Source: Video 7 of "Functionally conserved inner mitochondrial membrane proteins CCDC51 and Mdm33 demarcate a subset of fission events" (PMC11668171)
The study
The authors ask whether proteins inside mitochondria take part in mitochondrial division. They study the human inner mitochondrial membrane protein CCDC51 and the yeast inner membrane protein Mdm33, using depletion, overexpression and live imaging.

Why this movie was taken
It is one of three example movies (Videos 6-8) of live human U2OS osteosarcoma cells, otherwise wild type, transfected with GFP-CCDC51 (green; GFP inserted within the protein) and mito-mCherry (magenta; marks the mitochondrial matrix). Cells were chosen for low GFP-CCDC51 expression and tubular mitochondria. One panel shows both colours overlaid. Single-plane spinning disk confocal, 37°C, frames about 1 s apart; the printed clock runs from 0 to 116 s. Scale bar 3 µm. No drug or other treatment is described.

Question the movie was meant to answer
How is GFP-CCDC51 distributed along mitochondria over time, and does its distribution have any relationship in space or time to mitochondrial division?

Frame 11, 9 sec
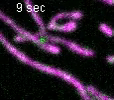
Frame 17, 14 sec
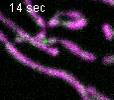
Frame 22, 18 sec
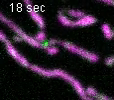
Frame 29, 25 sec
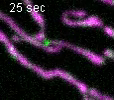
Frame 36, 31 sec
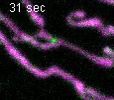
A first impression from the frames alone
A persistent, matrix-poor CCDC51 focus marks a site well before the mitochondrion parts there. Seen: one compact GFP-CCDC51 focus is present by 9 s, travels with the moving membrane, and lies where a gap opens at 47-48 s. Other foci are weaker and brief. Known: the inner membrane must be severed in division, and Drp1 acts from outside. Inference: an inner-membrane protein may mark or prepare the site tens of seconds ahead, so part of site selection could lie inside the organelle. This is a single event at a crowded crossing, so it shows association only.

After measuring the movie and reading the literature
Inner-membrane protein spot precedes a mitochondrial split
In this one event, a bright spot of the inner-membrane protein CCDC51 appears about 38 seconds before a human mitochondrion comes apart beside it, which is the example and the conclusion the source paper itself presents.

What cannot be tested comes first. This movie has no Drp1, ER or outer-membrane marker and only one plane, so it cannot say whether CCDC51 prepares or chooses a division site. It shows association in one event.

That association is real. CCDC51 sits in the inner mitochondrial membrane. A GFP-CCDC51 spot is missing as a point until frame 10, faint in frame 11 and full in frame 12, while the matrix signal hardly changes. An unseeded detector then finds it in 44 of 44 frames to frame 54, and no other spot in the movie lasts. It travels with the tubule for about 38 s. Between frames 54 and 55 (about 48 s) a dark gap opens just to its right. The spot dims briefly, recovers, stays on the left tip, recoils with it and fades over the next 15-20 s.

The matrix is about a third dimmer at the spot over roughly 0.4 um in frames 47-54. Video colour coding makes the depth uncertain, earlier frames are confused by crossing tubules, and a cruder measure gave a weaker dip in Video 6 and little in Video 8.

Two organelles merely touching is unlikely: just before parting the spot lies on one thin continuous tubule, and two facing ends recoil. In 3 of 3 GFP-CCDC51/mito-mCherry movies a spot precedes parting, but the authors selected these. Against a stronger claim, at least 2 of 5 lasting spots in these movies, both in Video 8, show no split, and 50 of the paper's 78 divisions carried no spot.

The paper already reports this. Fig. 5B, middle row, is this event; its table gives 28 of 78 divisions marked against 5 expected by chance, with divisions found blind to GFP. CCDC51 loss lowers the division rate. Passages read do not give lead time, a matrix profile, or the fate of all spots. Videos 9-10 show Drp1 and CCDC51 near each other without settling which comes first. Passive collection at an existing constriction fits equally well. Internal constriction as a priming step was already proposed in neurons.

A small side note: by eye, the Fig. 5B stills labelled 15 s and 30 s look exchanged relative to the movie. The finding is sound as association and is the source paper's own result; what remains new is the lead time of one event.

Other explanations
1. Two organelles touching, then separating: about 7%. For: crowded crossing before frame 45; no outer-membrane marker. Against: in frames 47-54 the focus is on one continuous thin tubule and two facing ends recoil. 2. The focus collects passively at an existing constriction, ER contact or Drp1 site: about 40%, fits everything seen; Videos 9-10 put Drp1 near such sites without settling order. 3. Chance meeting of focus and break: about 6% per event by the paper's estimate; repeats argue against it but were selected. 4. Sudden onset due to local z movement rather than assembly: about 35%; one plane cannot decide, which would make the lead time a minimum. 5. Expression aggregate: about 10%; low-expressing cells were chosen and endogenous CCDC51 also forms foci. 6. Matrix dip from video coding: contributes to depth, unlikely to make all of a 7-px dip. Rivals overlap and do not sum to one.

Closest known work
PMC11668171 (opened; the source, nearest): same event and conclusion. Left over: an explicit 38 s lead for one event and an approximate matrix dip, which are details. PMC5472732 (opened in part): inner-compartment constriction precedes division in neurons, at ER contacts and independently of the outer membrane; same idea of internal priming, different cells, no CCDC51. Seen in listings only: PMC4680886 (Mdm33 and inner-membrane homeostasis in yeast), PMC11423663 (Atg44 helps complete Dnm1 fission in yeast), PMC3654481 (ER contacts and division in yeast).

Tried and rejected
Whole-field refocus at onset: no sharpness change. Other equally persistent foci: none in this movie, but some in Video 8. Ring-based matrix ratio (0.47 here, 0.73 Video 6, 0.86 Video 8): neighbouring tubules inflate the ring here and tip positions after the split raise it in Video 8, so the along-tubule profile was preferred; it remains evidence that matrix poverty is weaker or absent in the other movies. Repeated frames: no consecutive pair was identical; the highest fine-detail correlation between neighbours was 0.50. Tests not runnable here: Drp1 order, outer-membrane continuity, z position, frequency in unselected data.

